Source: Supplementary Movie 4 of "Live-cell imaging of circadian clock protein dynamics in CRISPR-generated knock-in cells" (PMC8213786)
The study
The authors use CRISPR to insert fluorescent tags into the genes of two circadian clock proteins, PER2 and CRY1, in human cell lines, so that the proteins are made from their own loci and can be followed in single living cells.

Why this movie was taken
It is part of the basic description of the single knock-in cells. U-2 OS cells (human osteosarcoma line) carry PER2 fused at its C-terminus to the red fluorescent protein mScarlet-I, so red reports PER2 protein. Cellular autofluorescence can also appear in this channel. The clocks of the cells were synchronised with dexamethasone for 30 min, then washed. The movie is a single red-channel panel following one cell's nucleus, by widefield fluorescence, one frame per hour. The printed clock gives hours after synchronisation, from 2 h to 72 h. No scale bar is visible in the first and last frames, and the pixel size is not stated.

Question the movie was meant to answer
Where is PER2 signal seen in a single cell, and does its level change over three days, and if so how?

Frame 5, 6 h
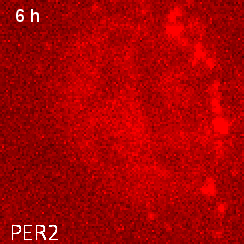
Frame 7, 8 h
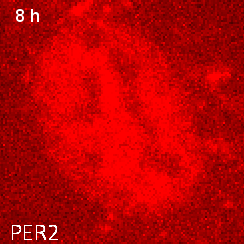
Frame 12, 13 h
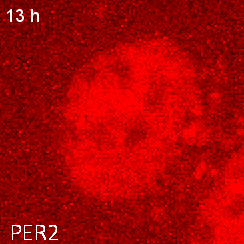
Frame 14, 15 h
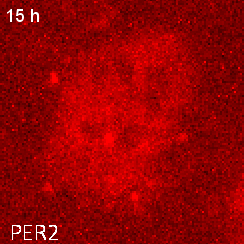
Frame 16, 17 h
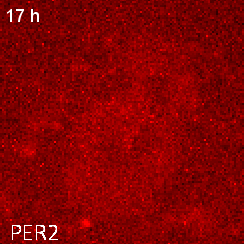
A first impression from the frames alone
PER2 stays abundant through a likely mitosis, then falls at once and seemingly together in both likely sisters. Seen: PER2 is near its maximum at 10-11 h. At 12 h it forms a smooth, soft-edged mass with no nucleolar patches and a second bright body beside it. At 13 h a smaller nucleus sits near a bright neighbour, and both dim by 14-15 h. Established: many nuclear proteins disperse in mitosis, and division can shift clock phase in mouse fibroblasts. Inference: PER2 was not cleared before mitosis, both daughters inherited a high-PER2 clock state, and the falling phase started within an hour or two of nuclear reformation. Mitosis could set the timing of PER2 loss, for example by changing kinase or repressor access, or the coincidence may be chance. At 12 h no chromosome-shaped gap is visible in the PER2 signal, although display saturation could hide one.

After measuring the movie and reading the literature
Dividing cell keeps PER2, then loses it on schedule
One human cell divided while it was full of the clock protein PER2, and the protein then faded in the followed daughter, and for three hours in what looks like its sister, at about the same hours as in the two other filmed cells, which were not dividing then.

PER2 is a clock repressor that builds up and disappears about once a day. Does a division at the PER2 peak set off its loss?

First, what could not be tested. The display is clipped from 9 to 12 h, so neither the total PER2 shared out nor its exact place in the mitotic cell can be measured. There is one such division, in 1 of 3 PER2 cells filmed.

The division is real. Between 11 and 12 h a large nucleus with nucleoli becomes a smooth body, a second bright body appears, and at 13 h a nucleus of about two thirds the area has re-formed. The authors mark it at about 12 h. CRY1 in Movie 2 shows the same smooth dispersal at mitosis, twice.

PER2 is still abundant at 12 h, then falls from 83 to 29 units between 13 and 17 h. The second body reads 85, 66 and 57 at 13-15 h against 82, 72 and 56 in the tracked nucleus, but less of it is in view each hour, and it is lost by 16 h. A parallel fall in likely sisters is thus seen once, briefly.

Mitosis as the cause is untested directly, and not needed. In 2 of 2 other PER2 movies the protein falls at the same hours while the nucleus is visibly intact: to 14 h in Movie 3, after which it is too dim to judge, and to 18 h in Movie 5. At 13 h PER2 stands at 0.75 of its 11 h value in both the divided cell and Movie 3; Movie 5 starts 1-2 h later (0.88). The average of 20 cells peaks at about the same time.

Some measurements cut the other way. The half-life after division is 2.6 h, close to Movie 3 (2.6-2.9 h), but this cell's later falls, with no division marked nearby, are slower (about 4-5 h), as is Movie 5's second cycle (4.0 h). Movie 5's first fall ranges from 2.5 to 4.8 h with the window. The first peak after dexamethasone is larger, which may explain faster loss, but a modest effect of division remains possible. The paper's second mark, on a rising limb, would argue against a trigger, yet I could not see that division.

The paper plots this event without discussing it in the passages read; its 12 h point was probably interpolated. Division is already known to affect later clock timing in mouse fibroblasts (PMC4299496). What is left is a direct view of endogenous PER2 carried through one mitosis, which needs unclipped data and many sister pairs.

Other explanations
1. Mitosis triggers or hastens the fall: about 10%. For: the fall follows within 1-2 h, and the cell's later falls without a nearby division are slower. Against: 2 of 2 undivided PER2 cells fall at the same hours and Movie 3 as fast. The paper's second mark on this cell, at about 60-61 h, is followed by further rise, but I could not see that division, so it counts little. A 1-2 h effect cannot be excluded with one cell.

2. The 11-13 h step is partly redistribution (dilution into the whole cell, incomplete re-import, changed thickness): about 40% as a contributor, untested because of clipping. The equal drop to 0.75 in undivided Movie 3 shows it is not required.

3. Defocused or substituted cell rather than mitosis: about 3%; against it, the small new nucleus at 13 h and the authors' mark.

4. Bleaching or display rescaling: under 2%, as background is too slow.

5. Second body is an unrelated neighbour: about 5%; against it, the bridge of haze, timing and matched level. It was never followed out of frame.

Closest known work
Nearest opened: PMC4299496 (Bieler 2014; passages read). In NIH3T3 cells with a Rev-Erb-alpha-YFP reporter, divisions fall on average 5 h before the reporter peak and set the timing of the next peak, also after dexamethasone; repressor dilution is proposed. Same: division and clock phase in single dexamethasone-treated cells. Different: mouse cells, transcriptional reporter, thousands of cycles. Note that its result (division shifts the clock) runs against reading division as having no effect, and one cell here cannot contradict it.

PMC2267494 (passages read): model of mitotic transcriptional shutdown acting on the clock; cites Nagoshi 2004, whose title says oscillations "pass time to daughter cells" (Nagoshi not opened). No PER2 imaging.

PMC8213786 (source, opened): same cell and curve, division marked. PMC4963210 (abstract only): endogenous PER2 in non-dividing brain clock neurons.

What is left as new: only the direct view of endogenous human PER2 carried through one mitosis.

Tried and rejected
Recovering clipped values from other colour channels: they are zero. Summed signal over the crop: falls 3,561 to 3,114 to 2,579 (thousands) at 11, 12, 13 h, but clipping and a sister partly outside make it unusable. Using the plotted 12 h point to show an earlier fall: probably imputed. Confirming the second marked division near 60 h: no rounding or small new nucleus seen. Claiming an equal decay rate in all undivided falls: rejected, since later cycles are slower and Movie 5 depends on the window. Movie 5's PER2 reading rises to 33 at 19 h, its division frame; bright clumps, probably autofluorescence, lie in the mask, so it was not used. Movie 1 was opened but not analysed (CRY1 only).

